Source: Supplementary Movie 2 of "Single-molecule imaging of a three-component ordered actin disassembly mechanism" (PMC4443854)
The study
The authors use TIRF microscopy of purified proteins, with no cells, to test what three mammalian actin-binding proteins, cofilin-1 (Cof1), coronin-1B (Cor1B) and AIP1, do to actin filaments, singly and in combination.

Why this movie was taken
It compares protein combinations at concentrations lowered enough for any severing to be counted. Filaments of rabbit muscle actin (10% labelled with Oregon Green, 0.5% biotinylated) were grown to about 10–15 µm and tethered to the coverslip through streptavidin; the solution was then replaced with buffer containing the test proteins. Only actin is fluorescent (called green in the caption, shown as white on dark here); Cof1 (150 nM), Cor1B (15 nM) and AIP1 (15 nM) are unlabelled. Four panels, left to right: Cof1; Cof1 + Cor1B; Cof1 + AIP1; Cof1 + Cor1B + AIP1. The printed clock runs from 00:00 to 05:50, apparently min:s, over 71 frames (about 5 s apart). Whether 00:00 is the exact moment of flow-in is not stated. Scale bar 20 µm.

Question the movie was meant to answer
Do the number, length and brightness of the actin filaments change over time, and does this differ between the four protein combinations?

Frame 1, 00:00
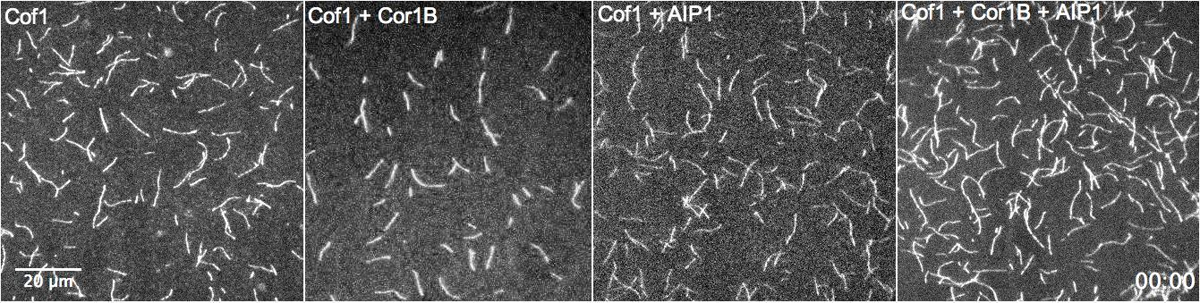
Purified actin filaments, anchored at sparse biotin–streptavidin points, are the only structures present, with no cell to rebuild them. Each filament is a polar, two-stranded polymer whose subunits hydrolyse ATP and release phosphate as they age. From other work, cofilin binds aged ADP-actin cooperatively and changes the helical twist, and filaments tend to break where decorated segments meet bare ones. Coronins can promote cofilin binding, and AIP1 speeds breakage of cofilin-decorated actin. The experiment asks whether 15 nM Cor1B or AIP1, or both together, makes 150 nM Cof1 more destructive.

At 00:00, most filaments in all four conditions are still extended, many of them several micrometres long or more. With all three proteins, the close-up shows long, gently curved filaments with largely continuous actin signal, some crossing or overlapping, alongside a few short pieces. These could be short filaments from assembly or early breaks; one frame cannot tell. No widespread fragmentation is evident, but the proteins may already be bound, since they are unlabelled.

Starting density differs, sparsest with Cof1 + Cor1B and highest with all three, so each population must be judged against its own start. Later, gaps within a filament would indicate severing, shortening from the ends would suggest depolymerisation, and abrupt loss of a whole piece could also be detachment.

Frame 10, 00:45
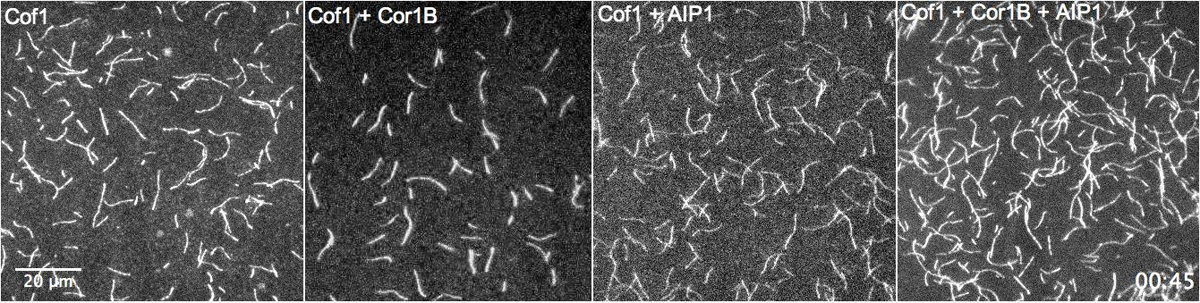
The filaments are still growing, and none of the four populations is being dismantled yet. Between 00:00 and 00:45 total filament length rises by about 15–20% in every condition, and isolated filaments matched from frame to frame lengthen by roughly 10–20 nm per second, about four to seven subunits per second. That pace fits ATP-actin still adding at barbed ends from monomer left in solution. With all three proteins, the network becomes denser for the same reason.

Landing adds to this. With Cof1 + Cor1B, a filament absent at 00:00 appears near the surface by 00:05–00:10, already several micrometres long, then bends into a curve as it stays. That is far too fast for growth from a seed, so it must have been captured from solution. Because filaments can land, a rising count alone does not show severing.

With Cof1 alone, Cof1 + AIP1 and all three proteins, the fluorescence between filaments is steady over this interval, so the solution containing labelled actin has probably not been replaced and the test proteins have probably not arrived. With Cof1 + Cor1B it is already falling, which suggests earlier exchange there. Free portions of filaments swing and flex, as expected between sparse tethers.

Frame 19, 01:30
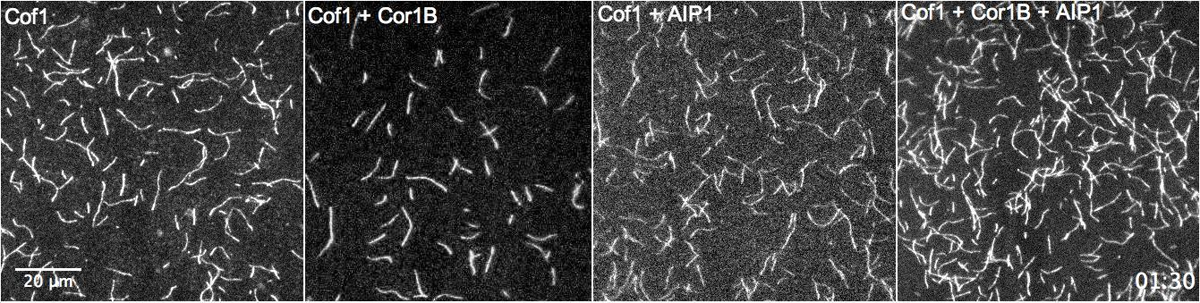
Filament growth stops and, with all three proteins, breakage begins. Up to about 01:15 filaments with Cof1 alone, Cof1 + AIP1 and all three proteins keep lengthening. From about 00:55 the fluorescence between these filaments falls, levelling off near 01:30, while the filaments themselves do not dim. This fits free labelled actin being washed out as the protein solution arrives, roughly a minute into the clock. With Cof1 + Cor1B the fall began earlier and growth ended before 00:50, so those filaments have probably had at least as long with their proteins.

By 01:30 several previously continuous three-protein filaments are interrupted by gaps, with short pieces still lying along the original paths. Gaps with actin left on both sides point to severing rather than loss from the ends. Counted from the solution change, the lag before breakage is only about half a minute, which probably covers cofilin loading, although the unlabelled proteins cannot show that.

With Cof1 + AIP1, growth has given way to a slight net loss and a few more short pieces appear by 01:30; breaks are likely just beginning, but swinging and landing make individual events uncertain. Filaments with Cof1 alone or Cof1 + Cor1B mainly bend and settle, without visible cuts.

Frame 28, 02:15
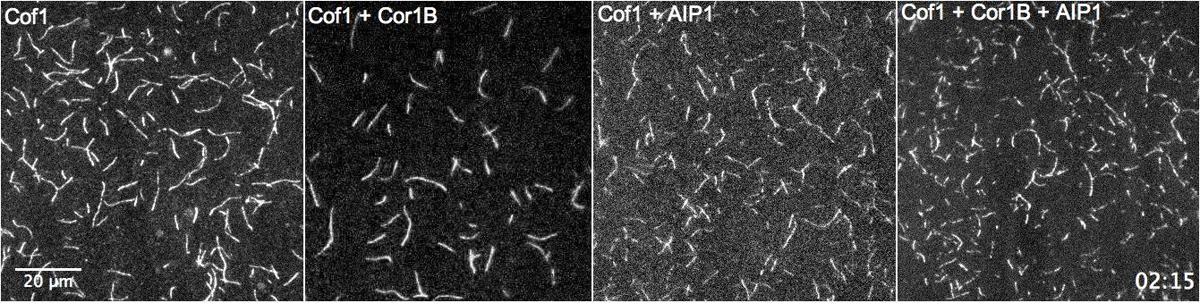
With all three proteins, the filament population is now being dismantled. Scattered breaks at 01:40–01:50 become widespread fragmentation by 02:00; by 02:15 the number of separate pieces has nearly doubled since 01:30 while total length has halved, although several long stretches survive. A looped filament opens gaps along its contour while neighbouring arcs stay in place, which is severing rather than end-only shortening. Much actin also leaves the surface: with 0.5% biotinylation, roughly one subunit in 200, short pieces may lack a tether and diffuse away, and new ends can also depolymerise.

Filaments with Cof1 + AIP1 begin to break from about 01:40, only slightly later, but lose length more slowly: about a quarter is gone by 02:15 and more long stretches remain. AIP1 therefore appears to promote breakage without Cor1B, and Cor1B mainly raises the rate, probably by aiding cofilin loading.

Cofilin alone also makes its first clear cuts. At 01:40 an isolated filament about 10 µm long becomes a 7 µm piece and a 3 µm piece that moves independently, and at 01:50 another filament loses the end of one arm, which stays nearby. These cuts are rare and most filaments remain whole. Filaments with Cof1 + Cor1B stay long and unbroken, so Cor1B does not visibly enhance severing without AIP1 so far.

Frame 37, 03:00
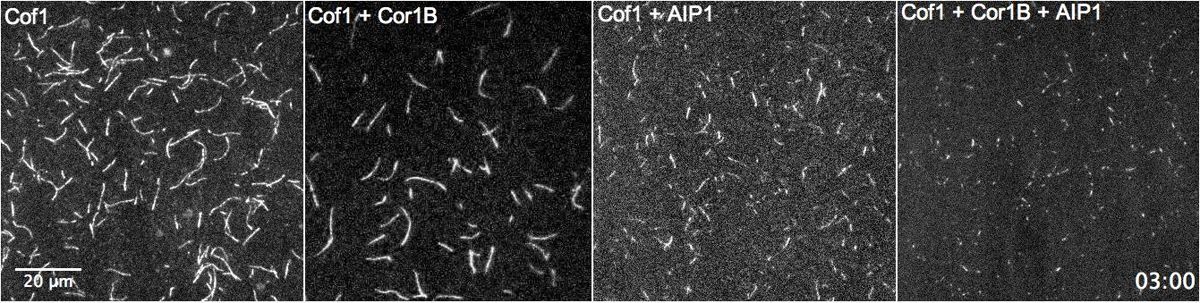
With all three proteins, severing has largely run to completion, and the system is now clearing the pieces. Filaments that still traced long contours at 02:15 break into strings of short segments by about 02:30–02:40. Those segments then shrink, dim and vanish largely in place, so that by 03:00 about a tenth of the peak filament length remains, as sparse specks. Further cuts too close together to resolve, depolymerisation from the many new ends and loss of untethered fragments could all contribute. From other work, AIP1 with cofilin yields fragments only about 50 nm long, against 300–500 nm for cofilin alone (PMC10638096), well below what this microscope resolves.

Filaments with Cof1 + AIP1 follow the same path later: their pieces are most numerous around 02:30, and by 03:00 short rods and dots predominate, with somewhat under half of the peak length left. Cor1B thus speeds dismantling rather than being required for it, probably by helping cofilin load.

Cofilin alone keeps cutting slowly. Its filaments gain a few more separate pieces, but total length barely falls and many filaments stay long. Filaments with Cof1 + Cor1B stay long and bright, flexing between tethers. AIP1 is therefore the component needed for rapid dismantling at these doses.

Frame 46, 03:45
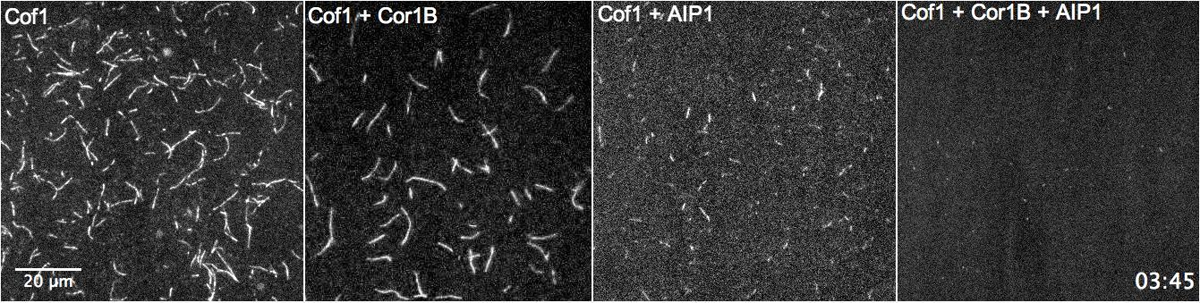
Without AIP1, cofilin leaves most actin polymer in place, whereas with all three proteins the remaining fragments are almost completely cleared. The sparse pieces present there at 03:00 fade or vanish progressively, leaving only a few faint specks by 03:45. Depolymerisation from the many ends or release of untethered pieces could each account for this; the movie cannot separate them.

The Cof1 + AIP1 population is now also mainly being cleared: its short rods become fewer and dimmer, with little sign of new long stretches to cut. It still lags behind the three-protein mix, consistent with Cor1B hastening the process.

Cofilin alone goes on severing slowly. With Cof1, the number of separate pieces keeps rising while total length falls only slightly, so longer filaments are being divided rather than removed; crowding still hides many individual breaks.

Filaments with Cof1 + Cor1B keep their number, lengths and crossings and dim very little, so bleaching is an unlikely cause of the losses elsewhere if illumination was similar. One long filament there shows a thin spot near one end that opens and closes between frames, too inconsistent so far to call a cut.

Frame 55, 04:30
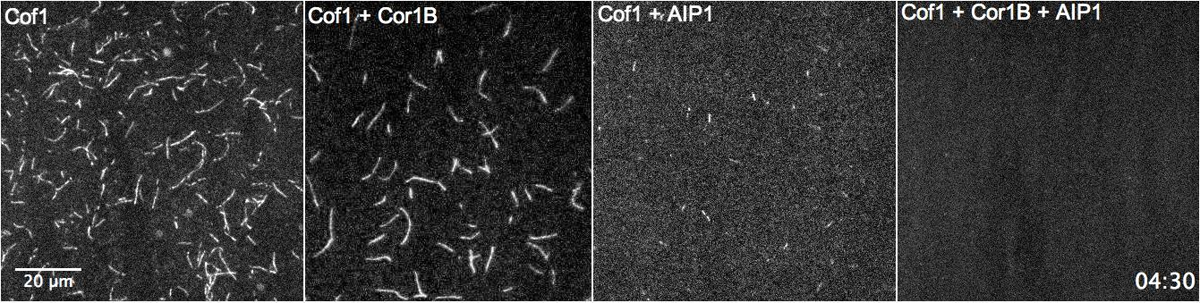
Cofilin alone is still breaking filaments slowly, and one cut can be followed closely. With Cof1, a long filament separates between about 04:15 and 04:30: its longer part swings away as a free rod, while the rest stays on the original path as a row of short dots. Other contours also become interrupted or shorter, with pieces left along or close to the original line. Most of this polymer stays on the surface, so cutting here is not followed by the rapid clearance seen with AIP1.

Filaments with Cof1 + Cor1B change little, remaining long; the one thin spot near the end of a long filament keeps opening and closing. Cor1B without AIP1 therefore does not visibly promote severing, and may even restrain it. In a companion movie from this study, labelled cofilin comes to cover Cor1B-treated filaments along most of their length while they stay whole, whereas filaments with cofilin alone break when partly covered. Fuller decoration, leaving fewer bare–decorated boundaries, is thus a good candidate explanation, though cofilin is unseen here; extensively decorated filaments are known to resist severing (PMC10638096).

The Cof1 + AIP1 remnants keep disappearing, leaving scattered short rods, while the three-protein population has almost no detectable filaments left. AIP1 thus drives near-complete loss, which Cor1B accelerates.

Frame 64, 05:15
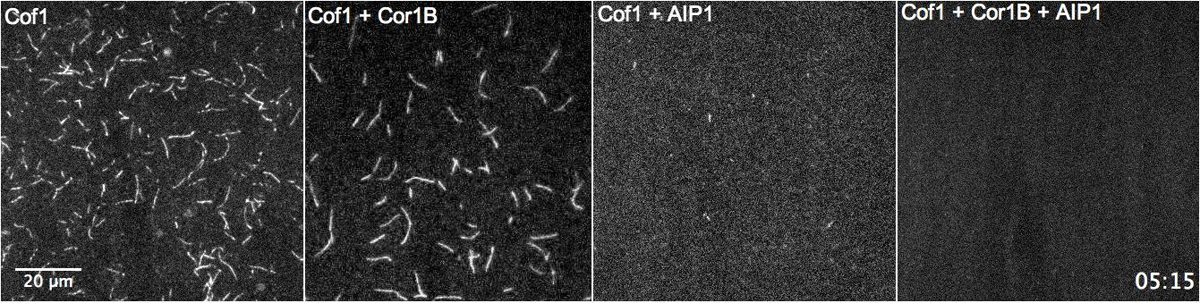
Cofilin alone keeps severing filaments gradually, turning longer polymers into many shorter ones without clearing them. With Cof1, the rod freed by 04:30 now turns and drifts off its old line, while the short pieces left behind stay on the original path, so some products are well tethered and others barely. A curved filament thins and becomes more interrupted along its arc, and a neighbouring arc looks beaded. Those beads hold their positions, so they could be tethered cut pieces, or a whole filament with uneven labelling or dimming by bound cofilin. Other short filaments pivot widely or bend sharply between frames, so their apparent length changes are not all breaks. Pieces that stay this long suggest that depolymerisation from the new ends is slow without AIP1.

With Cof1 + Cor1B, one long filament does break near one end: the thin spot seen earlier opens to a clear gap by 04:35–04:40, narrows briefly at 04:45, then stays open to 05:15 with both pieces in place. The rest remain continuous, so severing is possible with Cor1B but much rarer than with cofilin alone, despite many fewer filaments to judge from.

With Cof1 + AIP1, only a handful of short rods remain, several having faded or vanished since 04:30. The three-protein population is essentially exhausted, with no visible new filaments replacing it.

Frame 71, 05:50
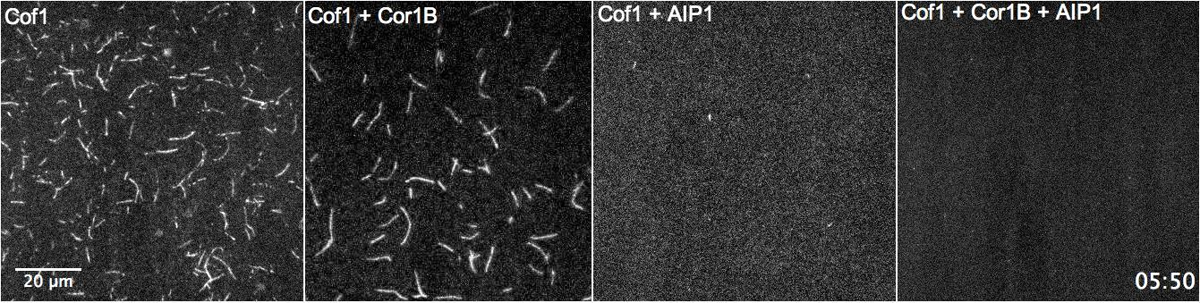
The system ends with two outcomes: filaments with AIP1 have almost all gone, while those without it mostly remain. Cofilin alone still leaves many short filaments, but fresh breaks are hard to find over these 35 s and the number of pieces no longer rises. One rod swings through most of a right angle without clearly shortening, probably around a tether. Another drifts until it lies against the end of a curved filament; this is contact, not branching, since no nucleator is present. That curved filament keeps its beaded outline throughout, as tethered pieces or an unevenly bright whole filament would.

With Cof1 + Cor1B, nearly all filaments remain long and continuous. The gap near the end of one long filament stays open, which marks it as a lasting break, but Cor1B has not visibly increased severing without AIP1.

With Cof1 + AIP1, the last rods dwindle to about four specks, while the three-protein population stays empty. Overall, AIP1 with cofilin dismantles filaments and Cor1B hastens this, probably by aiding cofilin loading, though that remains unseen here.

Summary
Purified actin filaments, held at sparse tethers, show how three proteins share the work of turnover. From other work, cofilin binds aged ADP-actin and strains it, coronin aids that binding, and AIP1 joins cofilin and triggers severing (PMC10638096). For about the first minute most filaments still grow, by roughly 10–20 nm per second, with some landing from solution. Fluorescence between filaments then falls and growth stops, which probably marks the arrival of the test proteins. With all three proteins, gaps open within filaments from about 01:30, half the length is gone by 02:15, only specks remain at 03:00, and almost nothing by 04:30. Filaments with Cof1 + AIP1 begin breaking only slightly later, about 01:40, but lose half their length by about 02:50 and are nearly gone by 05:50. Cofilin alone makes its first clear cuts at 01:40 and continues slowly, leaving many short pieces in place. Filaments with Cof1 + Cor1B stay long and bright, with one clear late break. AIP1 therefore turns slow cutting into rapid loss, and Cor1B hastens it, probably by aiding cofilin loading, which is unseen.

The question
Yes: number, length and brightness change, and the combinations clearly differ. Comparing 01:30 with 03:00 shows all three proteins acting fastest, with Cof1 + AIP1 behind; 04:30 and 05:50 show near-complete loss in both. In these two, pieces first multiply and then disappear. Cof1 filaments become shorter and dimmer: separate pieces rise from about 95 to 165 while total length falls by less than a third from its peak. Cof1 + Cor1B filaments keep nearly constant number and length after early gains and dim only modestly. The movie answers only partly how this happens. Internal gaps support severing, but depolymerisation and release of untethered pieces cannot be separated during clearance. Landings, crossings, unequal starting densities and one field per condition limit counts, and without cofilin-free controls cofilin's requirement is untested here.

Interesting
First, filaments with Cof1 + Cor1B are better preserved than with Cof1 alone. Cor1B may speed cofilin to full coverage, leaving fewer bare–decorated boundaries to break. A companion movie supports this: labelled cofilin covers most of the filaments with Cor1B and they stay whole. Confidence is moderate, given the sparse field. A Cor1B titration at matched densities, with labelled cofilin, would test this.

Second, much of the delay before breakage is probably solution exchange: three-protein filaments break about half a minute after the fluorescence between filaments starts to fall, then mostly fragment within another minute. That remaining lag could be cooperative cofilin loading. I am confident of the timing, less so of its cause. A flow marker with two-colour imaging of cofilin and AIP1 would separate these.

Third, fragments vanish with AIP1 but persist with Cof1 alone. AIP1 may promote end disassembly, or cut so finely that pieces lose their tethers or escape detection; fragments of about 50 nm are reported elsewhere (PMC10638096). The contrast is clear, the mechanism uncertain. Varying biotin density, tracking polarity-marked ends and measuring released monomer would help.

